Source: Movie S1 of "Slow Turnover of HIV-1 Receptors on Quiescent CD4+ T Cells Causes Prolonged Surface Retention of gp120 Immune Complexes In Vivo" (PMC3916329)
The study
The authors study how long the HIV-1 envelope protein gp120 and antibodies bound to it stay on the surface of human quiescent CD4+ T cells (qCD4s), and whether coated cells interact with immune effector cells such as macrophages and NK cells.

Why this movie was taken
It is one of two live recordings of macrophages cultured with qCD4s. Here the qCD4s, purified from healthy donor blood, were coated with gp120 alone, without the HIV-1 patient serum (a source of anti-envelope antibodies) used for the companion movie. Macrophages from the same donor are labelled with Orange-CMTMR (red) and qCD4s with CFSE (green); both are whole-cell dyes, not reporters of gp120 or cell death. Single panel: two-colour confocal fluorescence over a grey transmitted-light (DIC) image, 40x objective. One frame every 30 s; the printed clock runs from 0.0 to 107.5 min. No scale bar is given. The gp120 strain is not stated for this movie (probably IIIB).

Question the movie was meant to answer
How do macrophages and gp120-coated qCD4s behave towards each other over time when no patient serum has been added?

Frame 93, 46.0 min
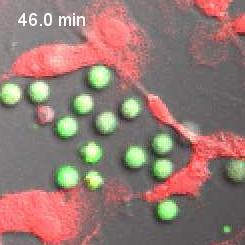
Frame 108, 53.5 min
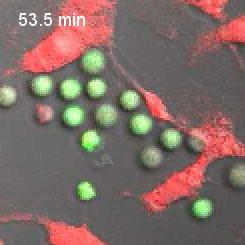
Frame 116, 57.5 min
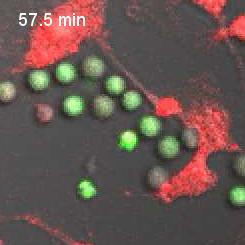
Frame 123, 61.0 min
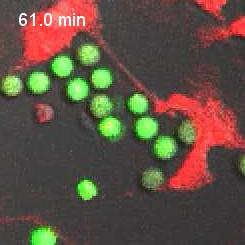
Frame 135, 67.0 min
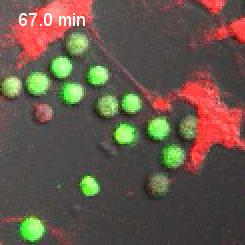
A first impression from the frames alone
Individual qCD4s lose most of their CFSE at different times but stay round and in place, leaving bright and pale cells side by side. Seen: from about 42 min single cells turn pale, some within about 1-2 min (70.5 to 71.5 min) and some over several minutes (77.5 to 81.5 min), while touching neighbours stay bright. Pale cells keep their outline for tens of minutes, a few looking slightly smaller. Known: after loading, most CFSE is bound to intracellular amines, largely protein, so rapid loss without bursting suggests leakage of soluble protein through a permeable membrane. Inference: an all-or-most event per cell, perhaps lytic permeabilisation or death after gp120, light or culture stress. The background does not predict it. Focus height and display changes contribute, since pale signal rose again at 60.5 min.

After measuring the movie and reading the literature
Single T cells abruptly lose green dye
In this one recording, seven round T cells were each measured losing about a third to three quarters of their displayed green brightness while neighbours stayed bright, three of them within 30 seconds; a sudden leak of cell contents is a likely but untested reason.

What could not be tested comes first. The recording has no impermeant dye, no z-stack, no varied light dose and no uncoated cells. Leakage, its trigger and any role of gp120 are therefore inference.

What is seen is a change in individual resting CD4 T cells lying among macrophages. In seven cells with a verified before and after, displayed green fell while other cells stayed bright. Three fell in a single 30 s frame: cell 29 at 71.5 min (109 to 49), cell 4 at 91.0 min (112 to 67) and cell 48 at 99.5 min (127 to 59). Other cells in those frames scattered around no change, and ordinary frame-to-frame scatter is about 9%. The fall is also present in the outer, mostly unclipped part of the cells. Four others (16, 10, 9, 37) faded over minutes.

Against a bright cell followed throughout, six of seven remained clearly dimmer later. Cell 9 nearly returned (0.69, 0.40, then 0.63) and cells 16 and 10 partly rose. Cells 16 and 9 also lost sharpness in transmitted light, so focus may explain part of the slow group. It fits the three sudden cells poorly: their sharpness was kept or rose. Bleaching does not explain a step confined to one cell.

For these three, sudden membrane permeabilisation with a retained dye fraction is my best reading, at about 60%. Cell 4 showed a green protrusion beforehand. But the transmitted-light relief of cell 29 did not change, and a wisp was seen in only one cell. Macrophage contact is not settled: cells 16, 10 and 29 were close to red signal, cells 9 and 48 far from it.

The serum-treated movie has one verified equivalent, 110 to 52 in 30 s, in a macrophage-attached cell. One cell shows that the event is not confined to Movie S1, and no more. Light or culture stress is a reasonable trigger: labels and light can permeabilise membranes elsewhere, but the laser dose here is not given.

The paper cites the movie for absent phagocytosis; the passages, Fig. 4 and Table S1 do not show fading. Fig. S5, made from such time-lapses, was unavailable. Sudden loss of soluble fluorescence at necrosis is already known (PMC2629126). What remains is a small new case, and a caution that CFSE brightness need not stay stable in long recordings like this one.

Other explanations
1) Focus or height: about 15% for the one-frame cells, about 40% for the slow ones. For: sharpness falls in 16 and 9; cell 9 recovers to 0.63 from 0.69 before; 16 and 10 partly recover. Against: sharpness is kept or higher in 10, 4, 48 and 37 and nearly kept in 29.
2) Photobleaching: likely a slow background (28/45 drifts down), under 5% for one-frame steps, since neighbours do not step.
3) Gain, compression or tracking error: about 3%; same-frame neighbours scatter around 1 and identities were checked by eye. Gain does affect all absolute values.
4) Macrophage-delivered damage: about 15%. For: cells 16, 10 and 29 were 12-13 px from the nearest red pixel before fading (background lower quartile 14 px), and S2 cell 12 is attached. Against: cells 9 and 48 were about 38 px away, 4 and 37 about 20-23 px (background median 21). Centre distance to detected red is a crude measure.
5) gp120-triggered lysis: about 8%. No uncoated control. Fig. 4F reports low apoptosis with gp120 alone in a different 48 h assay, which may not detect lysis.
6) Efflux or pH change: about 5%, more plausible for slow faders.
These are rough and can combine.

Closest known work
Nearest, opened in passages: PMC2629126. Same: in live imaging, soluble fluorescent protein suddenly disappears from a cell, there as it dies by necrosis. Different: Toxoplasma-infected mouse fibroblasts with genetic markers. Left as new: only that a similar abrupt loss is seen with CFSE in a few resting human CD4 T cells in this recording, cause untested.
PMC10611922, opened in passages: pyroptotic macrophages release soluble proteins yet retain organelles and architecture; biochemical, mouse line.
PMC4611486, opened in passages: light can permeabilise plasma membranes, labels add sensitivity; estimates under 500 J/cm2 per confocal image and a few kJ/cm2 tolerable at >=488 nm. Adherent lines; the dose in our movie is unknown.
PMC3442097, opened, abstract-length: CFSE loss in gp140-pulsed target cells is used as a killing readout and is monocyte- and antibody-dependent.
PMC8624610, opened in passages: CFSE among killing assays.
PMC8446805, opened in passages: pyroptosis of bystander CD4 T cells needs cell-to-cell virus transfer; no virus here.

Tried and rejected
My earlier statement that no faded cell returns towards its former level was wrong: re-measured against persistent cell 5, cell 9 nearly returns and cells 16 and 10 partly do. First tracker lost pale cells; replaced. Same-frame percentile reference is biased as more cells fade; cell 5 added. Cell 2 rejected for overlap; cells 33 and 34 pale gradually and are not counted; edge hits at frames 168 and 209 not counted. Area measure saturated, so the first reader's slight shrinkage is untested. S2 detector: 23 hits, 14 viewed as strips, one accepted. Searches on CFSE photodamage of lymphocytes gave no direct precedent; the search covers only open titles and abstracts.

